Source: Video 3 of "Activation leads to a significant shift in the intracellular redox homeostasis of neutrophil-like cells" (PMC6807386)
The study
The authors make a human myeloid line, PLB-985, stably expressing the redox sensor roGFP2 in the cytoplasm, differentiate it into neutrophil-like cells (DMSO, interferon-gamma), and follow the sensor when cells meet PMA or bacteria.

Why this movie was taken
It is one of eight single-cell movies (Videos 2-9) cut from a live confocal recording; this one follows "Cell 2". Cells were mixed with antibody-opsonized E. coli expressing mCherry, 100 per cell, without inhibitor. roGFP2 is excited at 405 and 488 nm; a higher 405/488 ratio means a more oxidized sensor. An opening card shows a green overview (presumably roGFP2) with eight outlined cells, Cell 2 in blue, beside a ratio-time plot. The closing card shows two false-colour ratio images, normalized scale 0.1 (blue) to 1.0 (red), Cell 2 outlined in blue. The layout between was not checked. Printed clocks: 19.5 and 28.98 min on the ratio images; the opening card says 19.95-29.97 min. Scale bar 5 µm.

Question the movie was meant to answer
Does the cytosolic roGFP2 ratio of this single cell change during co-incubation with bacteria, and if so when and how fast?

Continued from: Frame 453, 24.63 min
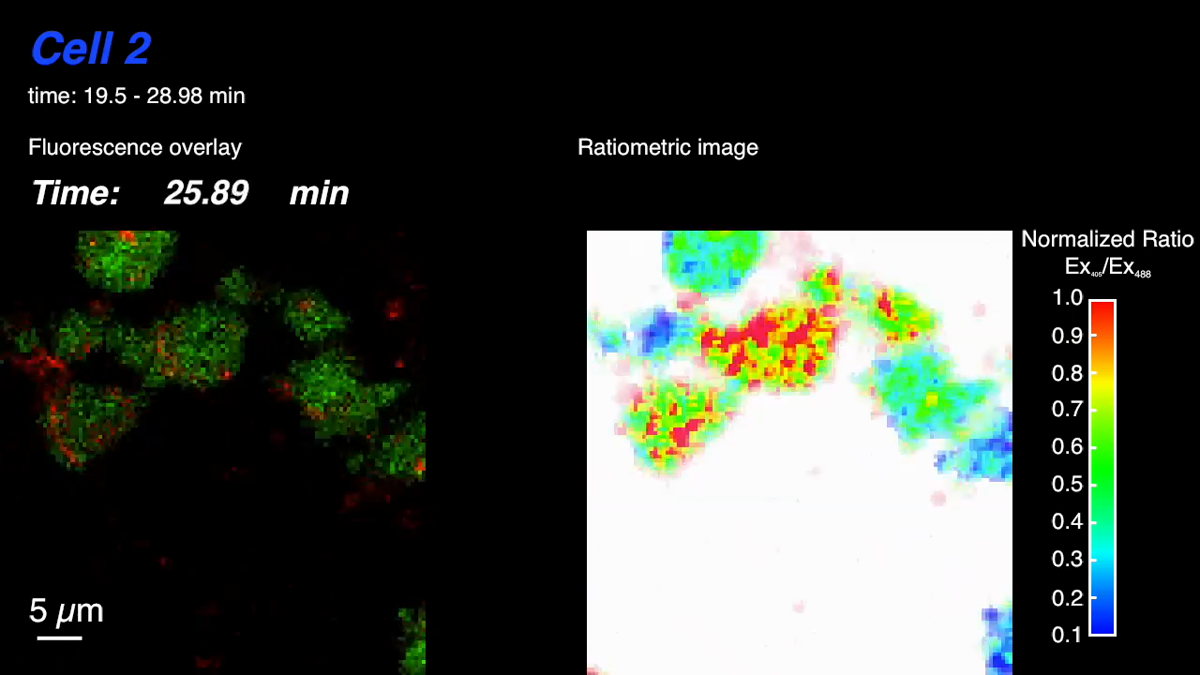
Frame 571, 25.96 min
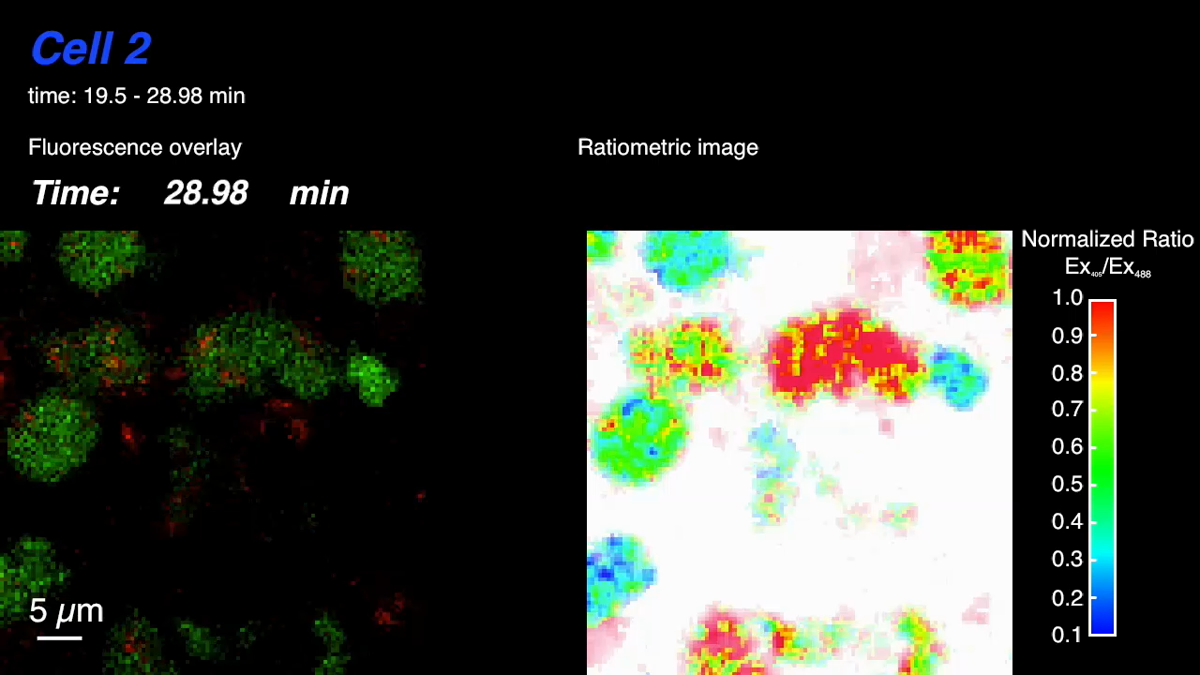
Cell 2's cytosol resumes oxidising: its roGFP2 ratio rises from about 0.8 to 0.9 between 26.3 and 27.3 min, then creeps to about 0.92, with roughly half its pixels at the top of the scale. Clipping at 1.0 hides how far it really goes, so the late slowing cannot be read as saturation. Its overlay fluorescence has fallen to about half its starting brightness while reduced cells remain nearly as bright, as expected if disulfide formation lowers 488 nm excitation. Its thiol-reducing systems show no visible recovery; oxidant input is probably still winning, although NADPH depletion could contribute.

Neighbours respond unevenly. One stays near 0.4, another does so despite a bright mCherry cluster at 26.5 min, and the bacteria-bearing cell beside Cell 2 holds around 0.65-0.75, but several cells near the field edges reach 0.75-0.9. The response is therefore not simply graded with bacterial signal.

Cell 2 keeps its cytosolic sensor, arguing against gross membrane rupture. Its section shrinks from about 120 to 60-75 µm² and returns within 45 s. Just before it does, a small oxidised body beside it joins the main body to make an arch 17 µm long; this may be a lobe re-entering the focal plane or another cell. Two mCherry spots stay inside it for the last minute, but uptake is unproven.

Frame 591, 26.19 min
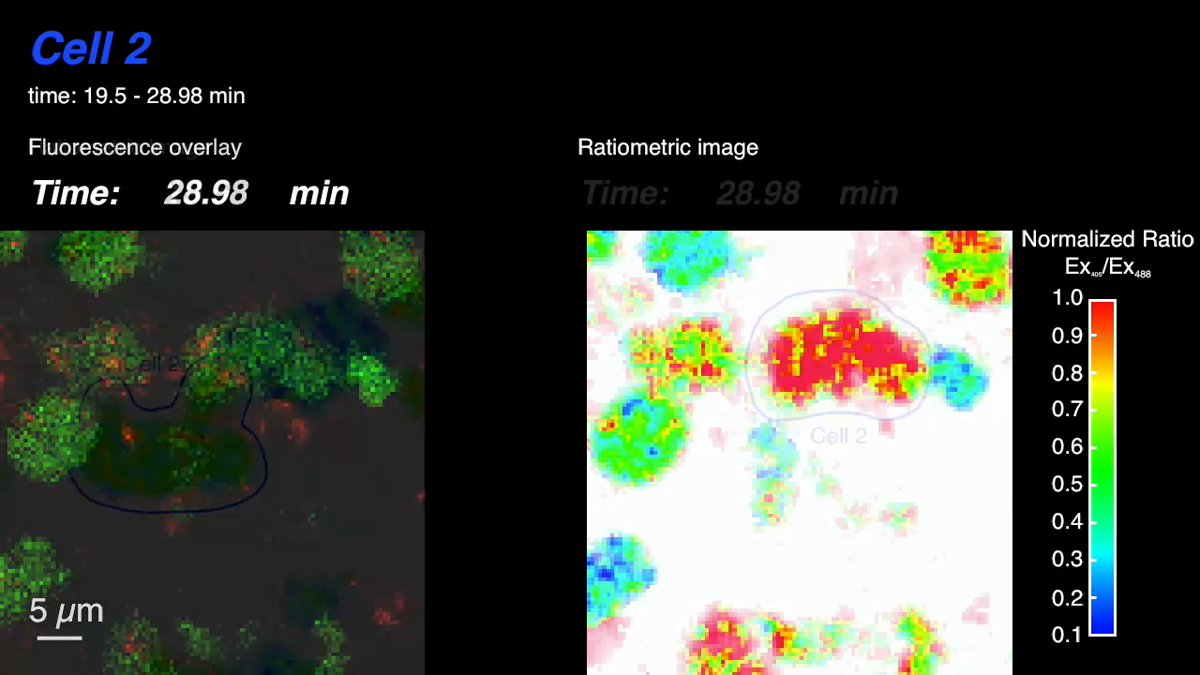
Cell 2 has not changed: the clock is held at 28.98 min while the recording gives way to the closing comparison, so no further oxidation or recovery can be read here. The authors' outline now emerging confirms that the strongly oxidised body is their Cell 2, the same cell that can be followed step by step through the live recording. It encloses the whole arch, including the smaller oxidised part that appeared separate from the main body less than half a minute before filming ended, so whether that part is a lobe of Cell 2 or a second cell stays open.

The small bright cell touching or nearly touching Cell 2 reads only about 0.3, against roughly 0.9 or above in Cell 2. H2O2 can cross membranes, so this steep contrast suggests that oxidant is largely produced and consumed within Cell 2, or that the neighbour has much stronger reducing capacity or does not respond. mCherry spots still overlap Cell 2, consistent with a phagosomal source, but neither uptake nor oxidase activity is shown directly.

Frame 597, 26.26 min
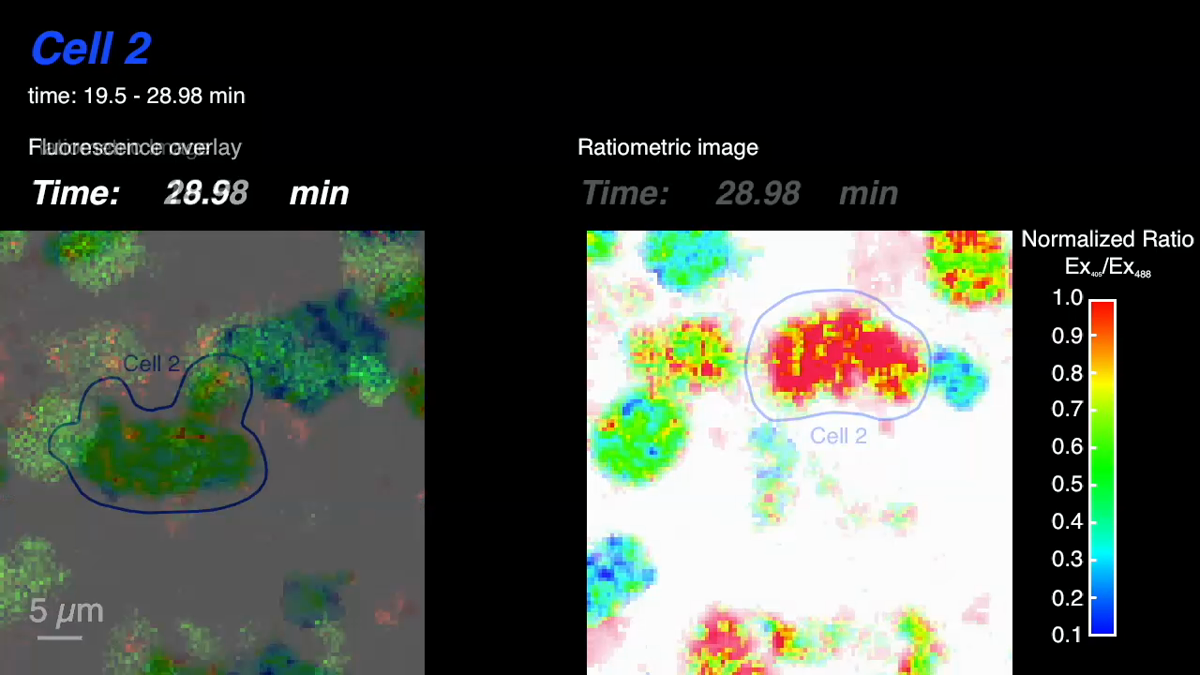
Cell 2 has not changed, since the recording is still held at 28.98 min and its starting image is only now fading in beside the end state. The pairing does allow a check: roGFP2 moves from about 0.55 at 19.5 min to an average of about 0.9, with nearly half its area clipped at the top of the scale, so the net change of roughly 0.04 per min is a minimum and is compatible with the fitted 0.046.

Cell 2's outlined profile changes from an elongated body with a thin extension to an arch without one. Its main body remains of broadly similar size, so this optical section gives no sign of gross swelling or collapse.

Cell 2 is not the only oxidised cell. Bodies near the upper and lower field edges also read about 0.7-1.0. Because reduced cells sit among them, the population probably responds unevenly, perhaps through different timing of phagosomal oxidase activation or different reducing capacity.

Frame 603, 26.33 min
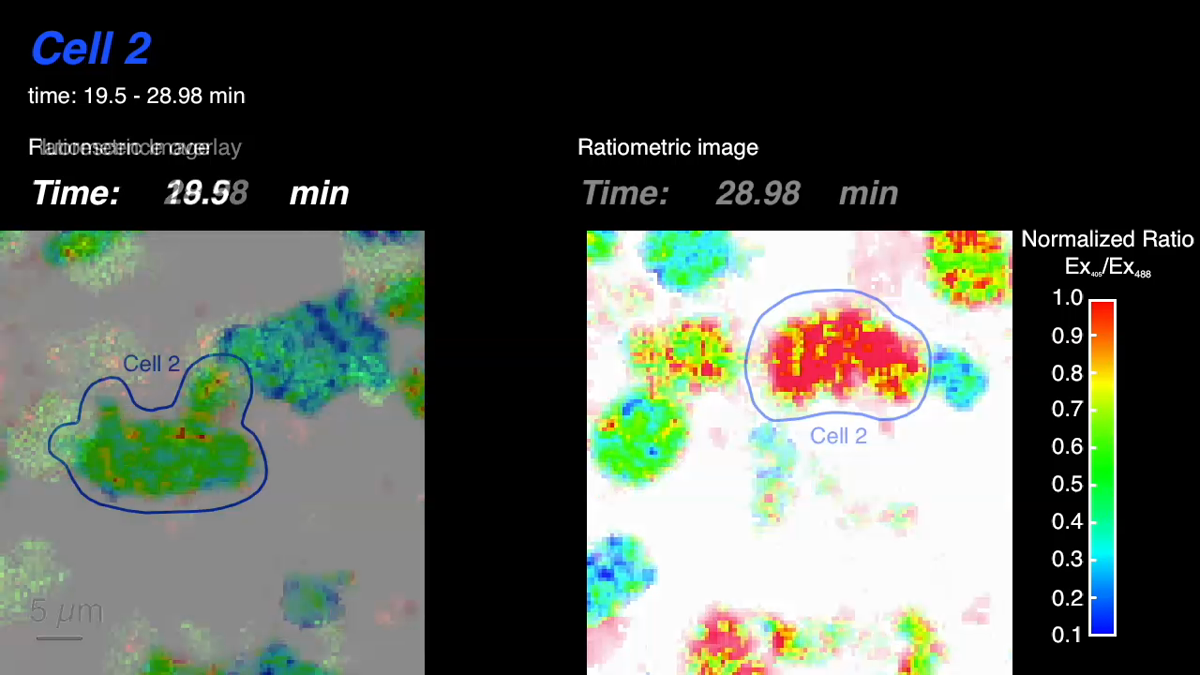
Cell 2 has not changed: these are two held moments, with the 19.5 min starting state becoming clearer beside the 28.98 min end state. The clearer pairing shows that oxidation involves the bulk cytosol. roGFP2 starts mostly near 0.55 with scattered lower patches, and by the end nearly the whole body has shifted upward, mostly to the top of the scale, with some areas around 0.7-0.8. A soluble sensor pool would behave this way as oxidant outpaces reduction, so the pattern cannot locate the source, even if that source is a phagosome.

Repeated 405 nm illumination can itself oxidise cells, but the end field still contains cells near 0.3-0.5 that probably received similar light, and in the companion whole-field recording one cell stays strongly reduced for more than an hour. Light alone is therefore an unlikely explanation, although no bacteria-free control is shown. The pale bodies mixed into the starting view belong to the fading 28.98 min overlay, so their overlap with Cell 2 is not evidence of contact.

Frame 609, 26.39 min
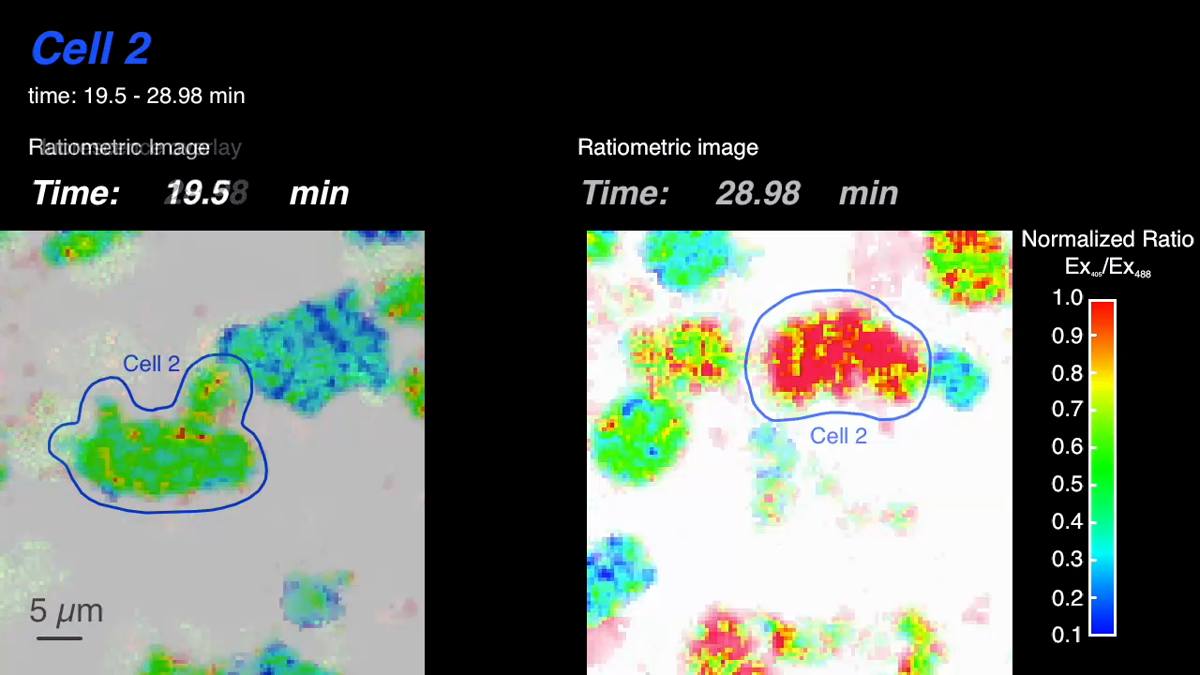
Cell 2 has not changed: the same two held moments remain, 19.5 and 28.98 min, so this interval adds no oxidation or recovery. With the overlay nearly gone, its starting cytosol reads about 0.55, with patches near 0.4, close to the plotted starting value of 0.5. Its roGFP2 was already more oxidised than in the large neighbour, mostly 0.2-0.4, but had ample room to respond.

The clearer pair also suggests that cells diverge over time. At the start most visible cell bodies read about 0.2-0.55; by the end some remain near 0.3-0.5 while Cell 2 and several others reach 0.7-1.0. That spread fits each cell crossing from buffered to overwhelmed thiol defences on its own schedule, probably according to its own oxidase activity or glutathione capacity. Because cells moved in and out of the field, the two images may sample different neighbours, so only Cell 2, which stays in view throughout, is safely compared with itself here.

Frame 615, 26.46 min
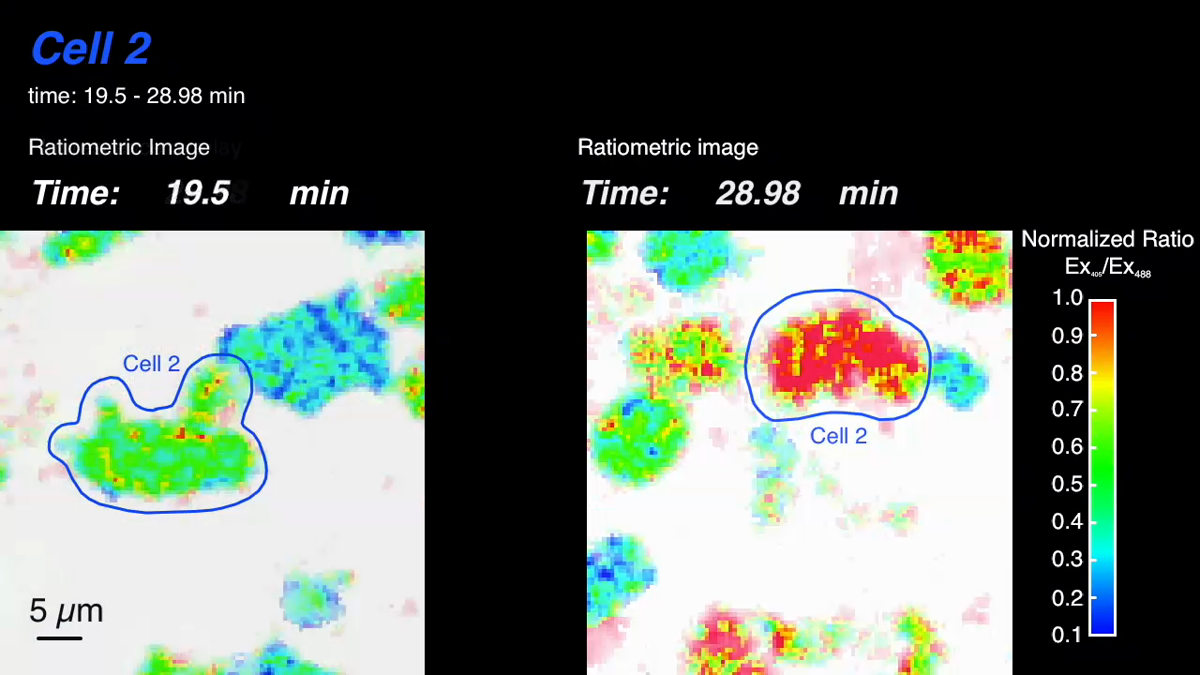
Cell 2 has not changed. The same 19.5 and 28.98 min states are held while the last of the overlay clears, so this interval says nothing about oxidation rate or recovery.

The cleaner starting image does show that Cell 2's main cytosol, near 0.55 with patches around 0.4, was intermediate rather than fully reduced. In the first minutes of the companion whole-field recording most cells read about 0.15-0.2, as expected when glutathione keeps cytosolic roGFP2 reduced, so Cell 2's oxidation had probably already begun. Without the normalisation reference, however, 0.55 cannot be read as about half the sensor oxidised.

The extension remains as the pale bodies fade, so it belongs to the 19.5 min scene, though whether it is part of Cell 2 is still uncertain. The faint reddish patches in its angle and outside the cells are dim, high-ratio signal that coincides with mCherry bacteria more often than empty background does, but not consistently, so these ratio images cannot establish bacterial contact. Cell 2's strong, widespread end signal supports genuine cytosolic oxidation, but leaves uptake unproven.

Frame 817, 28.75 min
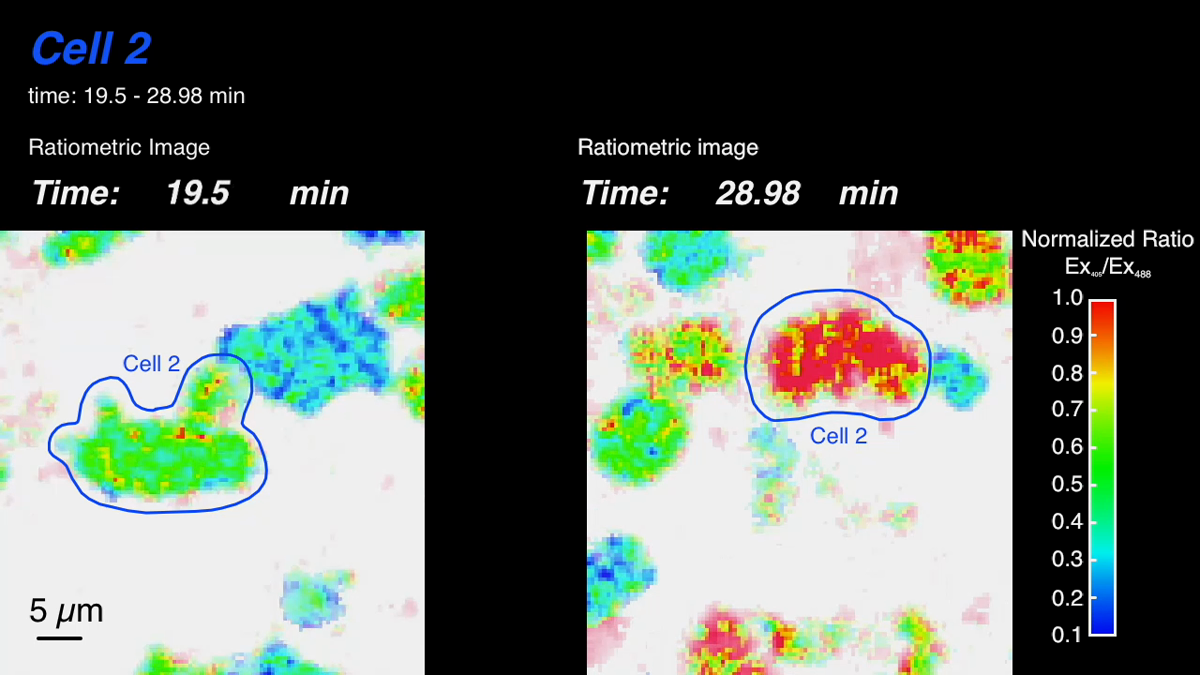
Cell 2 has not changed: the 19.5 and 28.98 min states stay on hold, and the slight final dimming affects the whole picture as it fades out. Nothing here shows whether its cytosol later recovers.

Taken together, the held states answer the movie's question for this cell. Its roGFP2 ratio moves from about 0.55 to 0.9 or more in 9.5 min, a net change of at least about 0.04 per min; a straight line through the whole live recording gives 0.047, matching the authors' 0.046. That average hides a flat start, two climbs of about 0.07-0.08 per min and a pause between them. A climb over minutes suggests sustained or repeated oxidant entry outpacing glutathione- and NADPH-dependent reduction rather than a single instantaneous pulse, although failing reduction could contribute. The first onset remains unknown because Cell 2 was already partly oxidised.

The phagosomal oxidase is the likely driver, but this movie shows neither uptake nor inhibition.

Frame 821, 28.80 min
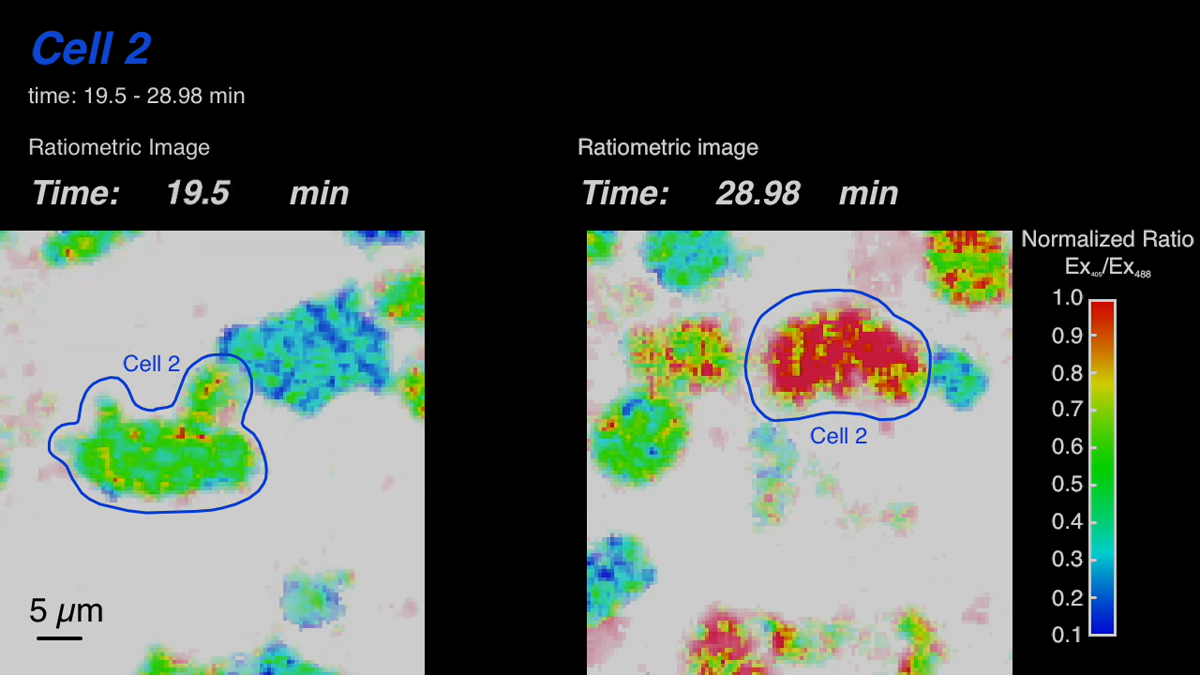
Cell 2 has not changed: both held states, 19.5 and 28.98 min, dim together as the picture fades out, so the darker ratio pixels do not mean reduction or loss of sensor. Whether its thiol systems later recover stays unknown. The roGFP2 disulfide is reversible, so a later fall in ratio would have shown that glutathione and NADPH supply were still working, while a lasting high ratio would point to continued oxidant or exhausted reduction.

The end mean of the whole cell is uncertain, because patches near 0.7-0.8 lower the average while clipping at 1.0 hides any higher values. The large oxidation itself is not in doubt, since most of the outlined body shifts from around 0.55 to the top of the scale.

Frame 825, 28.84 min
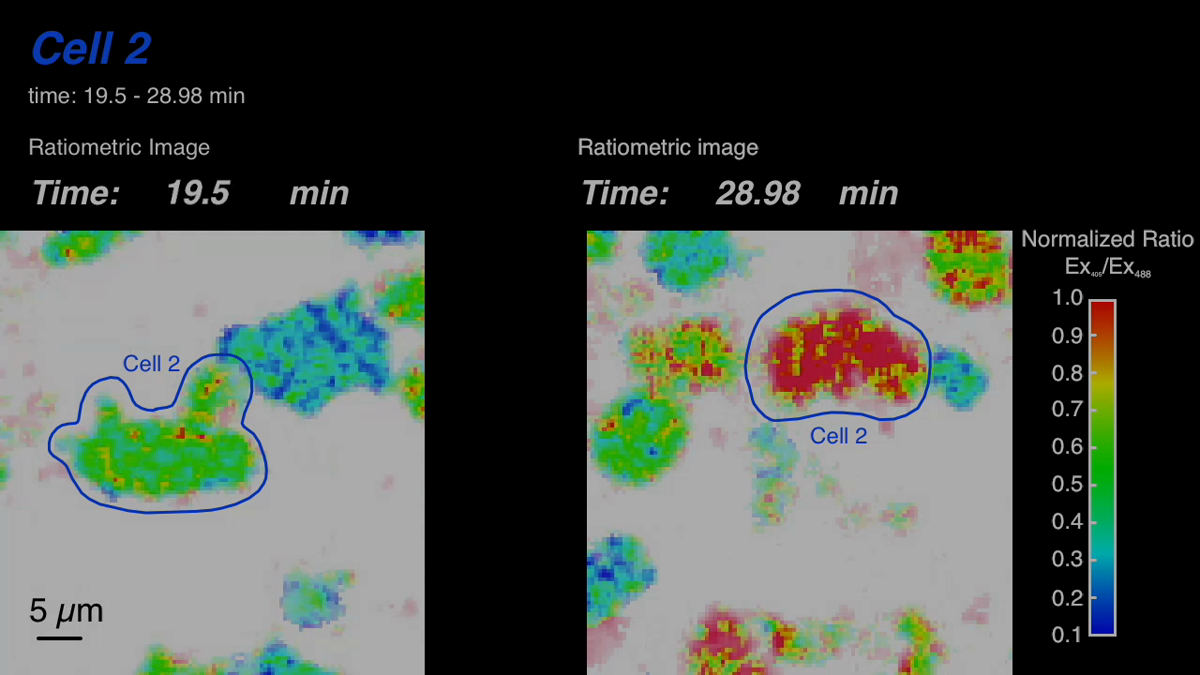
Cell 2 has not changed: both held states, 19.5 and 28.98 min, simply darken further with the fade-out, and the ratio pattern within each cell stays the same. This interval therefore adds nothing about continued oxidation or recovery.

The held end state does qualify my earlier idea of cells crossing from buffered to overwhelmed thiol defences. The round cell below and beside Cell 2 reads about 0.55, close to where Cell 2 began, while the cell next to it is a mixture of roughly 0.5-0.9 and Cell 2 is mostly at the top of the scale. roGFP2 thus spans a continuum across the population, which fits gradual oxidation that started at different times, but could equally reflect different steady balances between oxidant supply and glutathione-dependent reduction. Two still moments cannot tell whether the intermediate cells are on Cell 2's path or stably poised there.

